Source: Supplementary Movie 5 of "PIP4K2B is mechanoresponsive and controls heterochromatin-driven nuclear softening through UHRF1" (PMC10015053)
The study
The authors use hTERT_RPE1 cells, a human epithelial line, to ask whether PIP4K lipid kinases, which phosphorylate the lipid PtdIns5P, have a role in how cells handle mechanical cues. They use gene silencing and inhibitor drugs.

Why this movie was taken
It is the 2D motility assay for two PIP4K inhibitors, A131 and THZ-P1_2; neither is specific for one isoform. Cells are on fibronectin-coated glass. Listed conditions: DMSO (vehicle), A131 1 μM, A131 5 μM, THZ 5 μM, and THZ again as 5 μM (possibly a misprint for 10 μM). There is one field per frame; the first and last frames show different fields, so conditions probably play one after another with the clock restarting, but their order is not confirmed. Grey is transmitted light. Nuclei were stained with NucBlue for tracking; coloured outlines and lines appear to be tracked nuclei and their paths, colours probably only separating cells. Images every 10 min for about 18 h; the clock is h:min although labelled "min". Scale bar 150 μm.

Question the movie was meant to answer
How do cells move over time in each condition, and does movement differ between vehicle and inhibitor?

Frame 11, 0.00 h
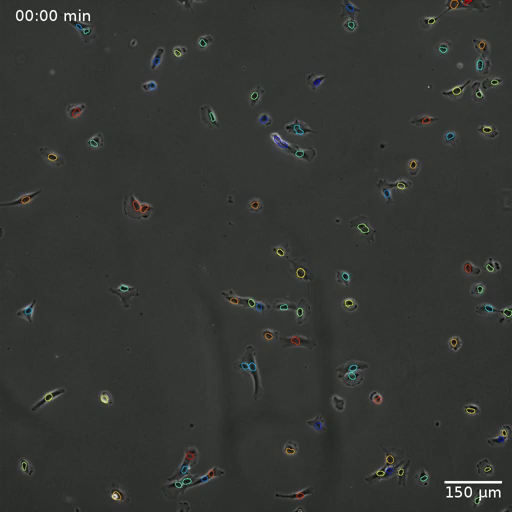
These RPE1 cells are adherent epithelial cells, plated here so sparsely that most must crawl alone. On fibronectin, integrins bind the matrix and link it through adhesion complexes to actin; polymerising actin pushes out a lamellipodium, while myosin II pulls on the adhesions and retracts the rear. Phosphoinositides help regulate this machinery: PtdIns(4,5)P2, for example, supports talin binding to integrins and controls many actin regulators. PIP4Ks convert PtdIns5P to PtdIns(4,5)P2, though they supply only a small share of the cell's total, so inhibiting them may act mainly by raising PtdIns5P or through local lipid pools. The experiment asks whether this changes how cells travel.

A title card reading DMSO comes just before this field, so these are the vehicle cells and set the normal behaviour. They are attached but differ in how far they have spread and polarised. Some are small and compact, with bright phase edges, probably still spreading or weakly adherent; others are drawn into spindles with the nucleus mid-body, and a few have broad, thin lamellae that suggest a front. Several touch in pairs or short chains, where contact could steer movement, but there is no continuous sheet. Nuclear outlines mark starting positions without paths, so speed and persistence are still unknown. The mixture of shapes is therefore ordinary variation rather than a drug effect.

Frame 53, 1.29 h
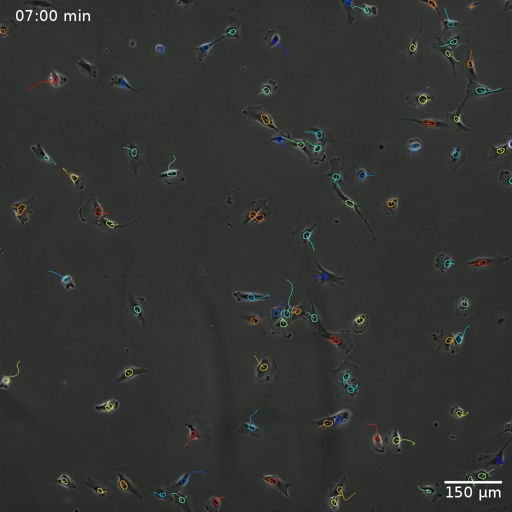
Over these seven hours the vehicle cells become actively but unevenly motile, typically moving about 16 µm in an hour. Some leave long, curved recent paths, while others, like one well-spread cell near the field centre, barely leave their starting area. Actin-driven protrusion and myosin-driven rear retraction are probably well coordinated in the travellers; the slow cells spread widely without sustaining one dominant front. Paths bend and some reverse, as expected when isolated cells repeatedly reselect a leading edge without a directional cue.

Many compact cells have since flattened or elongated, supporting the earlier idea that they were still spreading. Division is quick and complete: one cell rounded up by about 1 h and was two adjacent cells by 1:40, and another rounded at 4:20, cleaved at 5:00, and its daughters had crawled almost 90 µm apart by 7:00. One polarised cell did the opposite: between 1:00 and 1:10 it collapsed into a blebbing ball that never divided or respread, so it probably died. Another cell pair pulled apart into long spindles, while the central chain rearranged into a loose cluster, so contacts remain temporary. These rates and timings are the vehicle reference for the later fields.

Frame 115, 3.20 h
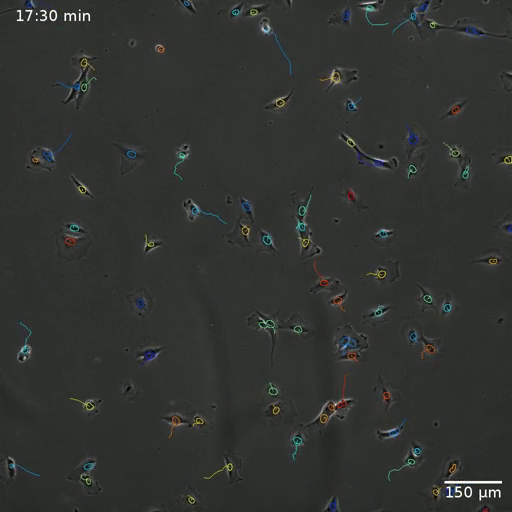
Motility in vehicle has not faded: up to 17:30, the end of this run, the cells still crawl, mix and reverse at about 15-19 µm in an hour, and in five hours a typical nucleus ends about 55 µm from where it started. Several of the longest recent paths belong to compact, phase-bright cells, but compactness is not a rule. Across isolated cells, spread area does not predict less travel, and a large flat cell at the left moved roughly 100 µm after 7 h behind a broad lamella. Keeping one dominant protrusion and releasing the rear probably matter more than how far the cell has spread.

Cell contacts remain fluid. The central cluster strung out into a chain and then dispersed. Nearby, an incoming cell joined a pair, and by about 16 h the three had lined up in a short train with a ruffled end. Another cell crawled one way until about 14 h, reversed, and ended beside a neighbour; it turned before visible contact, so repolarisation may be intrinsic.

Division continues: a cell that rounded near 8 h was two cells by 10 h. The blebbing ball from the first hours stays small and round and never respreads, which fits a dead cell. These cells are the reference against which the inhibitor fields can be judged.

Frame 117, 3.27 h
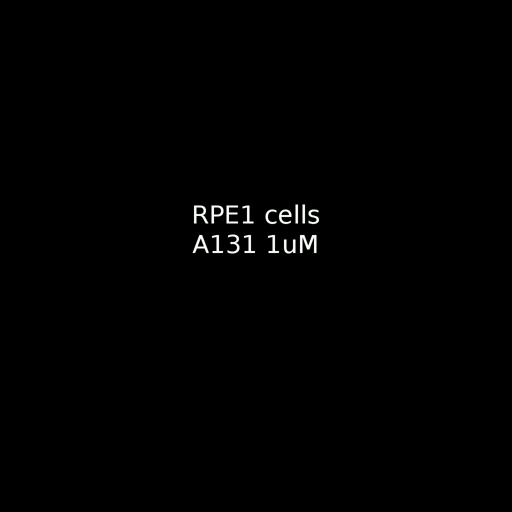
The system was not imaged here: a card reading A131 1 μM replaces the cells, so the vanished nuclei and paths mark the end of one run, not a response. Because the DMSO card came before the first field, cards introduce fields: the crawling, reversing, dividing cells seen so far are the vehicle reference, and the coming cells are in 1 μM A131.

In other work, A131 inhibits PIP4Ks at around micromolar concentrations, so 1 μM may block them only partly, letting PtdIns5P rise while bulk PtdIns(4,5)P2 changes little. If this pathway tunes adhesion turnover or actomyosin tension, the treated cells could differ in path length, persistence or spreading. A131 also acts on mitosis by a separate activity: it arrests transformed fibroblasts in mitosis, whereas normal fibroblasts mostly stop reversibly at G1/S and rarely fail division (PMC5736559). Lingering rounded cells could therefore reflect that second action rather than a motility effect. Since vehicle cells already ranged from near-stationary to far-travelling, only a shift across many cells would suggest a drug effect.

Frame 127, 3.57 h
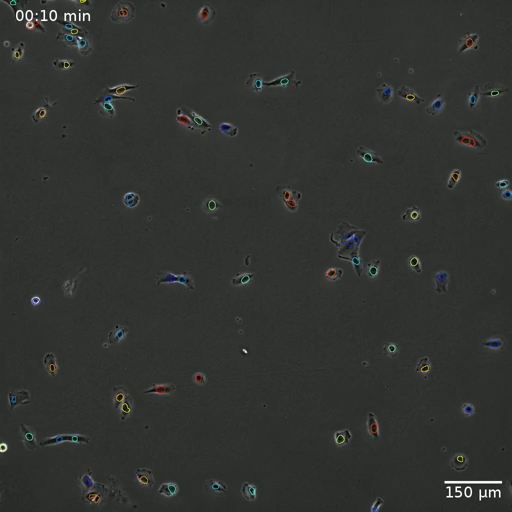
A new population of RPE1 cells is now starting its run in 1 μM A131. At 10 min on the restarted clock, they are attached and already polarising much as the vehicle cells did: some are compact, others are stretched into spindles, and a few have a broad lamella on one side of the nucleus. Integrin adhesion and actin-driven spreading therefore still work, although how long the drug has been present is unknown.

Many cells sit in pairs or small groups, some with two closely apposed nuclei, which could be recent sisters, binucleate cells or neighbours in contact. Only a few cells are rounded and phase-bright, so there is no sign of mass mitotic rounding at this point. One round cell encloses what looks like a paired or lobed nucleus and may be finishing division or only beginning to spread.

The nuclei have essentially no paths yet, so any effect on speed or persistence has still to appear.

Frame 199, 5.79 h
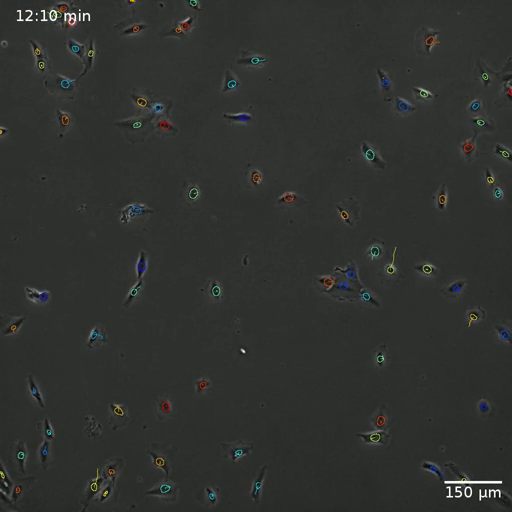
Cells in 1 μM A131 stay mostly alive, adherent and able to repolarise, but they slow down within a few hours. Typical hourly movement falls from about 11 µm in the first 3 h to about 6 µm by 6-9 h and stays there, whereas vehicle cells held about 16 µm. Recent paths are mostly stubs, with only a few longer runs. Because the decline runs over hours while cells keep changing shape, it looks like a gradual loss of effective crawling rather than a failure to attach.

Mitosis is disturbed in at least one cell. An adherent cell rounded by 3:00, stayed a tight sphere for nearly five hours, blebbed at 8:00, and spread again as one undivided cell, where vehicle cells cleaved within about an hour. This suggests prolonged arrest followed by exit without division, although no chromosome signal proves it. Another cell was round for only about half an hour and later held two close nuclei, so division is not blocked in all cells.

Spreading proceeds: the round cell with the lobed nucleus flattened as one cell by about 2 h. The long wavy strand on it is not its own tail, because it drifted in already detached and stuck to the cell. A pair of apposed nuclei drew out into two end-to-end spindles, and a member of a trio left while the remaining two joined a neighbouring pair in a broad four-cell cluster.

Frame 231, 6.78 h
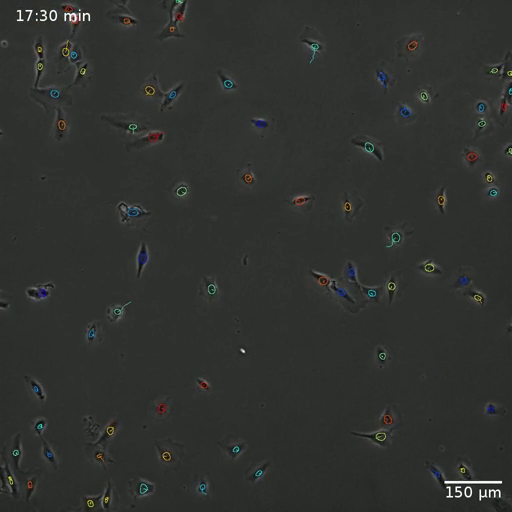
In 1 μM A131 the cells keep remodelling their edges, but few turn this into travel: typical hourly movement stays near 6 µm, about a third of vehicle, and many nuclei end within about a cell length of their positions 5 h earlier. One single cell keeps a contorted, phase-bright margin at one end, perhaps partly stuck debris, while its nucleus hardly moves, and another swings its axis between spindle and compact forms while drifting only slightly. Actin protrusion therefore still works; the limiting step is probably keeping one front dominant or releasing the rear.

The capacity to migrate is intact in some cells. One near the top pulled in its rear and reversed by 13:00, ran about 130 μm behind a ruffled front by 15:00, then turned sharply and crawled roughly 70 μm more by 17:30.

Contacts also still release. The four-cell cluster split into two pairs by about 15:00, and one partner of the end-to-end spindles crawled away while the other stayed. I see no new prolonged rounding in these hours, so arrested cells are not accumulating. One bright sphere has stayed round since the start, carried along by the neighbours it touches, and could be arrested or dead.

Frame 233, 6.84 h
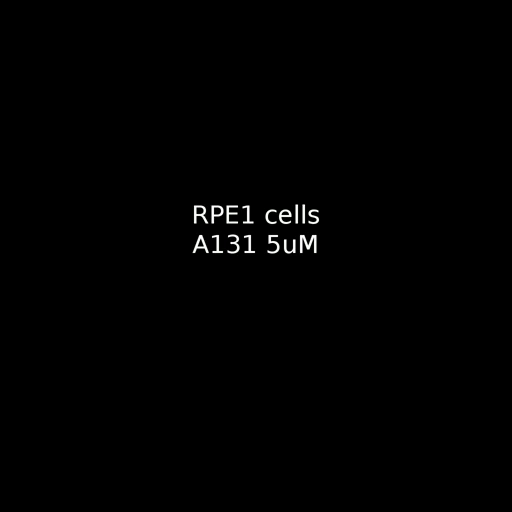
No cells were imaged here: a card reading A131 5 μM ends the second run at 17:30, so the missing nuclei and paths are not a response. The low-travel cells just seen were in 1 μM, and the coming field is the higher dose.

The higher dose tests whether the loss of travel is graded. If PIP4K activity helps cells keep a dominant front or release the rear, stronger inhibition should shorten paths further or sooner while cells stay spread; if 1 μM already nearly saturates the effect, 5 μM may end up similar. In other work A131 also acts on mitosis, and its effects differ between normal and transformed cells (PMC5736559). The cell that stayed round for nearly five hours in 1 μM already hints at this second action here, so widespread rounding, blebbing or detachment would point to mitotic arrest or toxicity rather than a specific motility defect.

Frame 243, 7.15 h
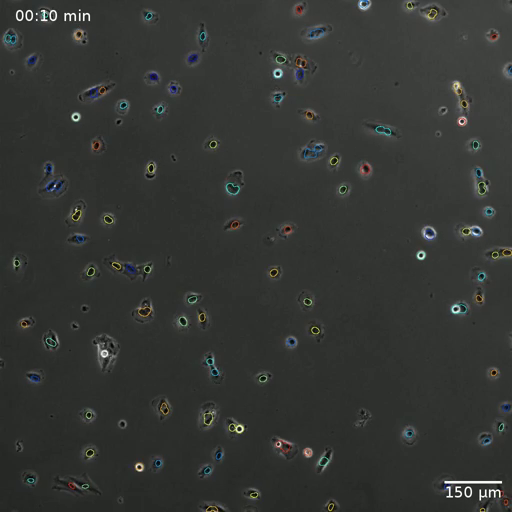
A new set of RPE1 cells is starting its run in 5 μM A131. Most are attached, but many have spread only a little, with a narrow rim of cytoplasm around the nucleus. Others have already polarised: one is a long spindle, and one extends a lamella from one side of an indented nucleus. Integrin adhesion and actin protrusion therefore still operate.

About ten cells are round and phase-bright, against one or two at the start of the vehicle and 1 μM runs. They could be mitotic, loosely attached or dying; whether they divide, flatten or stay round should separate these. If the drug had only just been added, this may reflect plating differences rather than dose.

Several nuclear outlines are two-lobed, which could mean binucleate cells, misshapen nuclei or touching neighbours tracked as one; the last would make some paths unreliable. No paths have formed, so motility cannot yet be compared.

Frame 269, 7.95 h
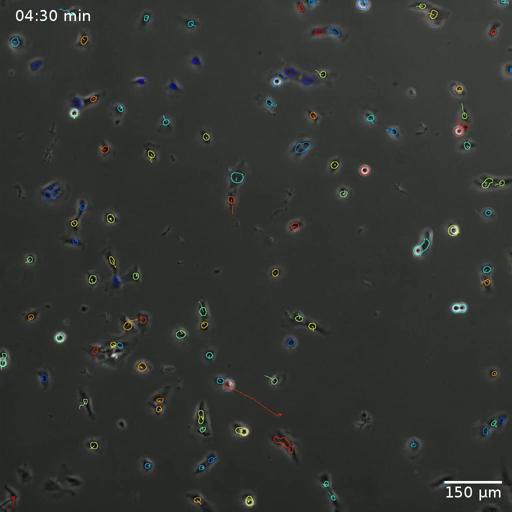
In 5 μM A131 most cells remain adherent and change shape but travel little, and they are slow from the start: about 7 µm in a typical hour over the first 3 h, against about 11 µm at 1 μM and 16 µm in vehicle over the same hours. The higher dose may therefore act sooner, though earlier drug exposure or poorer spreading at plating could do the same. Crawling still works: one cell moved about a cell length into end-to-end contact with the cell carrying an indented nucleus.

The longest path is probably not migration. A round body with no visible front shifted by over 200 μm, mostly after 2 h, so it was likely drifting loosely attached and would inflate measured speed.

Round cells are mixed. One became stationary by 1:40 and was flattening by 3:50, so it was still attaching. Two others went the opposite way: an adherent cell became a tight bright sphere by 3:00, and a crawling cell with a drawn-out process rounded by about 4:00. Neither has divided by 4:30, so for the first mitosis is already longer than in vehicle.

Some two-lobed outlines have resolved into separate nuclei, and the long spindle into two cells, so neighbours tracked as one explain at least some of them.

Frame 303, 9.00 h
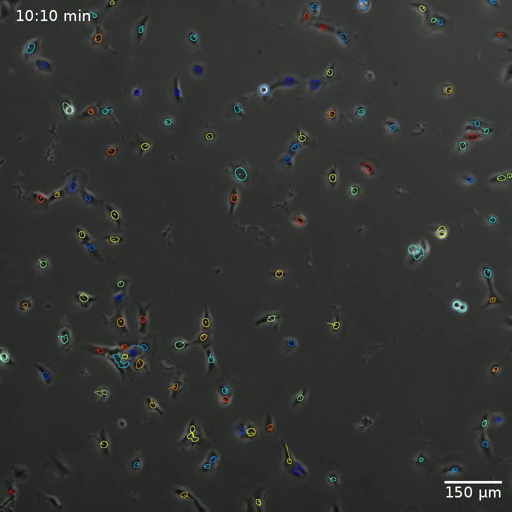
In 5 μM A131 many compact cells have become spindles and several bright round cells have flattened, but two of these flattened after an abnormally long mitosis-like rounding. One adherent cell that rounded by 3:00 stayed spherical beyond 5:00, blebbed and was spreading undivided by about 6:00. The other, a crawling cell, stayed round from about 4:00 to 9:10 and had flattened as a single cell by 9:40. Vehicle cells cleaved within an hour, so exit from a prolonged mitosis without division is the likeliest reading, rather than late attachment; without a chromosome label it remains an inference. One rounded pair remains unchanged. The drifting body stopped beside a neighbour and is flattening, which supports passive drift followed by integrin attachment.

Most nuclei still move only about a cell length, near 6 µm in a typical hour, now the same as at 1 μM. Contacts do release: a touching pair crawled apart to roughly 170 μm. Elsewhere a thin strand still joins separating cells, probably a slowly released tail, while four neighbours linked into a branched chain. Several merged nuclear outlines have opened into chains of separate cells, so overlap tracked as one nucleus explains more of them.

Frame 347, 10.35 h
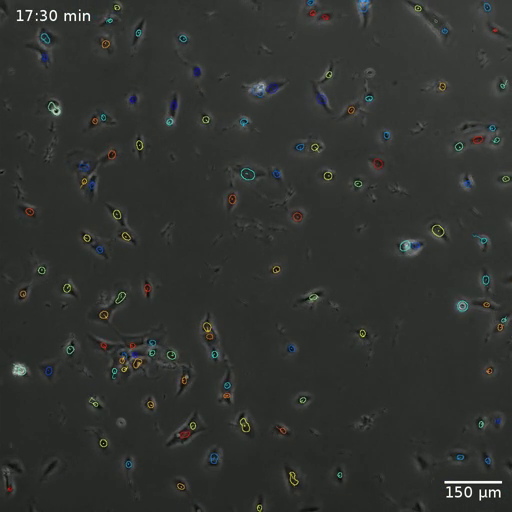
By the end of this 5 μM A131 run, cells still adhere, polarise and exchange contacts, but most remain within about a cell length of where they were seven hours earlier. Typical hourly movement has fallen to about 4-5 µm, roughly a quarter to a third of vehicle and close to the 1 μM cells, so the dose mainly brought the slowdown on earlier.

Rear release is slow but possible. The branched chain broke up when one cell joined the large cluster. Another cell crawled roughly 75 μm clear of that cluster, while its neighbour is still tethered to it by a long thin strand. The cluster stays together, its cells stretching processes more than dispersing, so opposing fronts and cell-cell attachment probably hold it in place.

Round cells diverge: one flattened by about 13:50 without visible division, with a large outline where its nucleus and a neighbour's had lain, while two that stayed bright until 16:20 are irregular and granular by 17:30. Blebbing death is likely in these, possibly after prolonged mitosis, though disordered respreading could look similar. Together with the earlier long-rounded cells, this suggests that A131 delays or aborts mitosis in a minority of these cells.

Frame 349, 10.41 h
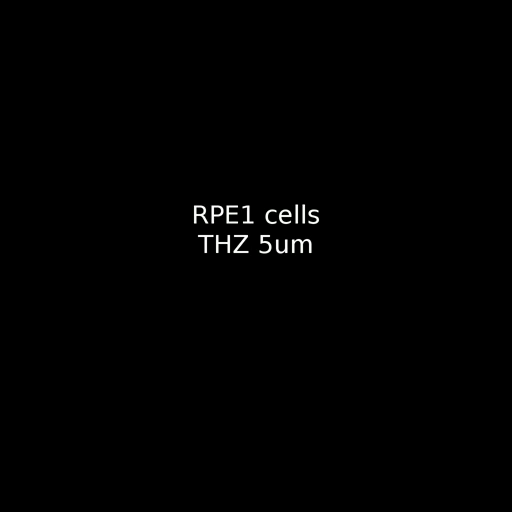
No cells were imaged here: a card reading THZ 5 μM ends the third run at 17:30, so the cells and paths were replaced rather than lost. The low-travel, slow-releasing cells just seen were the 5 μM A131 set, and the coming ones receive THZ-P1-2.

The coming field tests whether a chemically different inhibitor gives the same behaviour. In other work, THZ-P1-2 binds all three PIP4Ks covalently, at a cysteine in a flexible loop near the ATP site, so inhibition is irreversible and can build up with time (PMC9643393). If THZ cells also stay spread but travel little, a shared PIP4K effect becomes more likely, because A131's separate mitotic activity would be a poorer explanation. If they move like the DMSO cells, A131 off-target effects or insufficient inhibition by THZ are possible. In leukaemia cells THZ-P1-2 also impairs autophagy and mitochondria and causes apoptosis (PMC9643393), so widespread rounding or death would complicate any motility reading.

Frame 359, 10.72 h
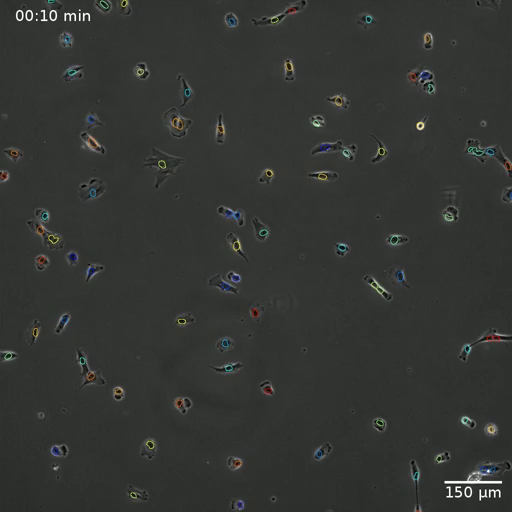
A fourth RPE1 population is starting its run in 5 μM THZ-P1-2. These cells are attached and many have already broken symmetry: some are tapered, with a broad end opposite a narrow tail, while one near the upper left spreads several pointed arms with no single front. Integrin adhesion and actin protrusion therefore work at this point, although a covalent inhibitor may not yet have reached its full effect.

Many others remain compact with small, lobed margins, probably early protrusions competing around the edge, though blebbing is possible. Only about three are round and bright, far fewer than at the start of the 5 μM A131 run, so there is no early sign of widespread rounding or detachment. A granular body near the lower right may be a dying cell.

One rod-shaped profile holds a dumbbell nuclear outline, possibly two touching cells tracked as one. No paths have formed, so motility cannot yet be judged.

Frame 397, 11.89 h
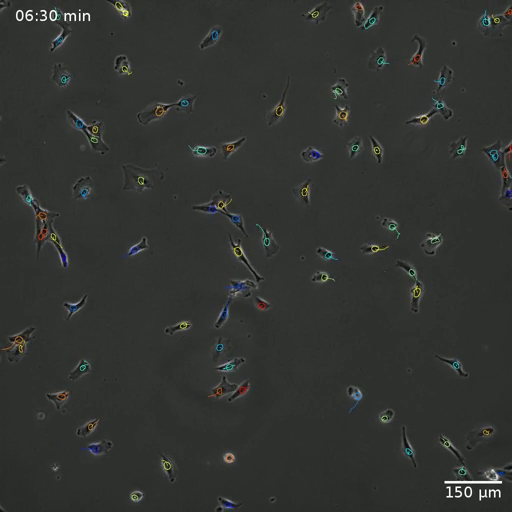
In 5 μM THZ-P1-2 the cells keep spreading and polarising and travel only somewhat less than vehicle: about 11-12 µm in a typical hour, against about 16 µm, so most nuclei finish about one to two cell lengths from their start. Many compact cells with lobed margins now have lamellae or spindles, so the lobes were mostly competing early protrusions, not blebbing death. One central spindle stretches a long process while its nucleus stays put, and another cell crawls roughly 100 μm but trails a thin tail, suggesting slow rear release. At this stage these cells lie between vehicle and the 5 μM A131 cells.

Division still completes. One elongated cell had rounded by about 1:40-2:20, was respreading by 3:20-4:20, and had become two adjacent cells by 5:30. Another bright sphere looked doubled at 1:10 but flattened as one tracked cell, so its division is uncertain.

Contacts form and release: nearby cells joined the left-hand chain, while another pair separated. The dumbbell outline was two nuclei, whose cells moved about 100 μm apart by 1:10, possibly recent sisters.

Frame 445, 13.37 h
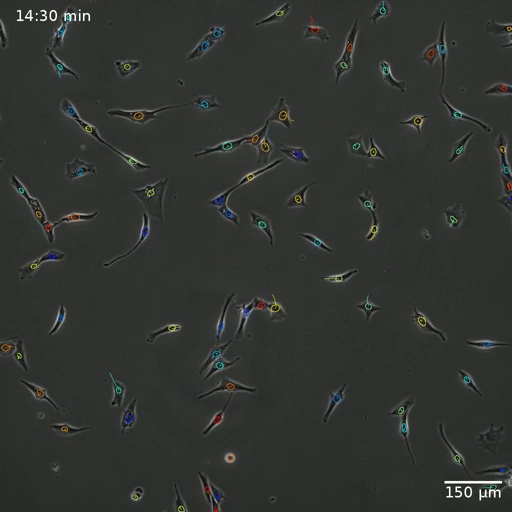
In 5 μM THZ-P1-2 the population shifts toward elongation as it slows: compact, broad cells give way to spindles with long, thin processes, while typical hourly movement drops from about 10 µm at 6-9 h to 7 µm by 12-15 h, less than half of vehicle. A decline over hours is what a covalent inhibitor might give as binding builds up, but the movie does not measure that. The cell beside the large flat one shows why the processes are not all slow tails. Its process grew outward to roughly 140 μm by 14:30 while the nucleus hardly moved, so it was extended rather than left behind. Weak actomyosin contraction, perhaps with microtubule support, could explain this, but is a guess.

Other strands are tethers. Two upper-left neighbours drew apart while a thin bridge lengthened between them, and a compact trio stretched into a line.

Crawling still works. One cell behind a broad lamella ran about 150 μm, fastest from 10:30 to 13:10, into a central cluster. A lower central spindle retracted its rear and travelled similarly far to join another group, so slow release is not failed release. A third migrant became star-shaped by 14:30, its single front apparently replaced by competing ones.

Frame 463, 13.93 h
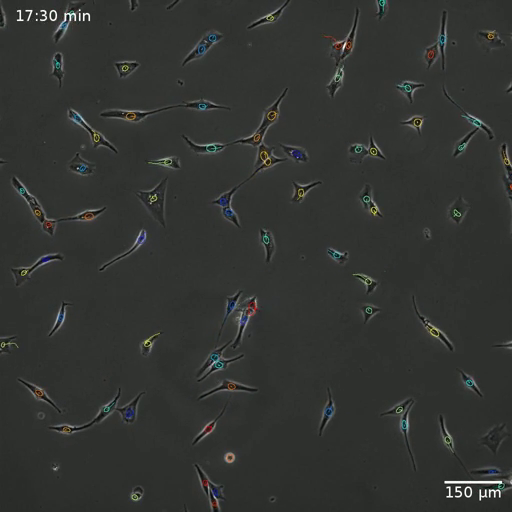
At the end of this 5 μM THZ-P1-2 run, slow rear release again proves to be delay rather than failure. The long bridge in the upper-left chain thinned and broke between 16:10 and 16:20; the remaining partner shortened, while the freed cell crawled roughly 100 μm in all at a fairly steady pace. Myosin-driven contraction and adhesion turnover therefore still work. A central spindle shows the delayed state: its nucleus advanced about 65 μm beside the upper cluster, mostly before 16:30, while its rear thinned into a tether still holding the group behind.

Several cells, including one that joined an upper pair, moved 60 μm or more in these three hours, so limited travel is not uniform, even though the typical cell covers only about 7 µm in an hour. The star-shaped cell became three-pointed but stayed put, consistent with competing fronts.

I see no clear division. Isolated cells are now typically about 90 μm long, against about 65 μm in the first hours and in vehicle, so elongation is a real shift in this field, though one field cannot prove the drug caused it. In the lower cluster, one track vanished as nuclei crowded together, so lost tracks need not mean lost cells.

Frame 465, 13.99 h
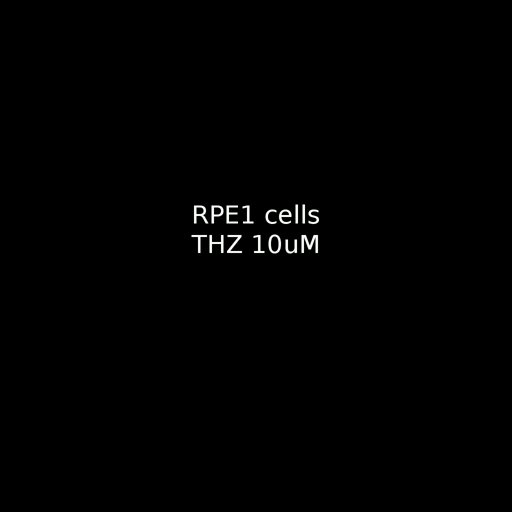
No cells were imaged here: a card reading THZ 10 μM ends the fourth run at 17:30, so the tethered, elongated cells were replaced rather than lost. It settles the dose: the second "5 μM" in the listing was a misprint. All five conditions have now been named by a card before their field, beginning with DMSO, so the coming cells are in the higher THZ-P1-2 dose.

Because covalent binding accumulates with both concentration and time, doubling the dose may bring inhibition on sooner rather than deepen it, particularly if 5 μM already nearly saturates PIP4Ks. Slowing, long processes and delayed rear release appearing earlier, or in more cells, would suggest a dose-dependent effect on contraction or adhesion turnover. Widespread rounding, blebbing or detachment would instead suggest off-target toxicity.

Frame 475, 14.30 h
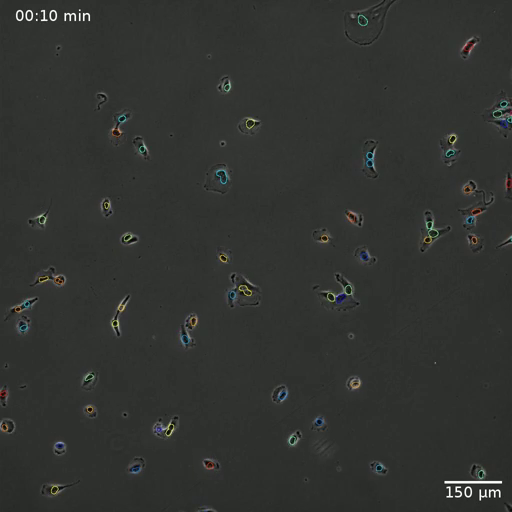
A fifth RPE1 population is starting its run, in 10 μM THZ-P1-2. Integrin adhesion and actin-driven spreading work here too: the large cell at the top edge has a broad, smooth, rounded lamella opposite a tapered end, and smaller cells have fan-like lamellae or spindle shapes. Many others stay compact with lobed margins, as at the start of the 5 μM run. Almost none are round and bright, so there is no early sign of toxicity.

Some cells already have long or thin connections: two spindles are joined end to end, possibly recent sisters, and one cell at the right carries a curled strand that could be a process or stuck debris. Such shapes later in the run cannot therefore automatically be credited to accumulating drug. One broad cell encloses a dumbbell nuclear outline, suggesting it is binucleate, although overlapping neighbours remain possible. No paths have formed, so motility cannot yet be judged.

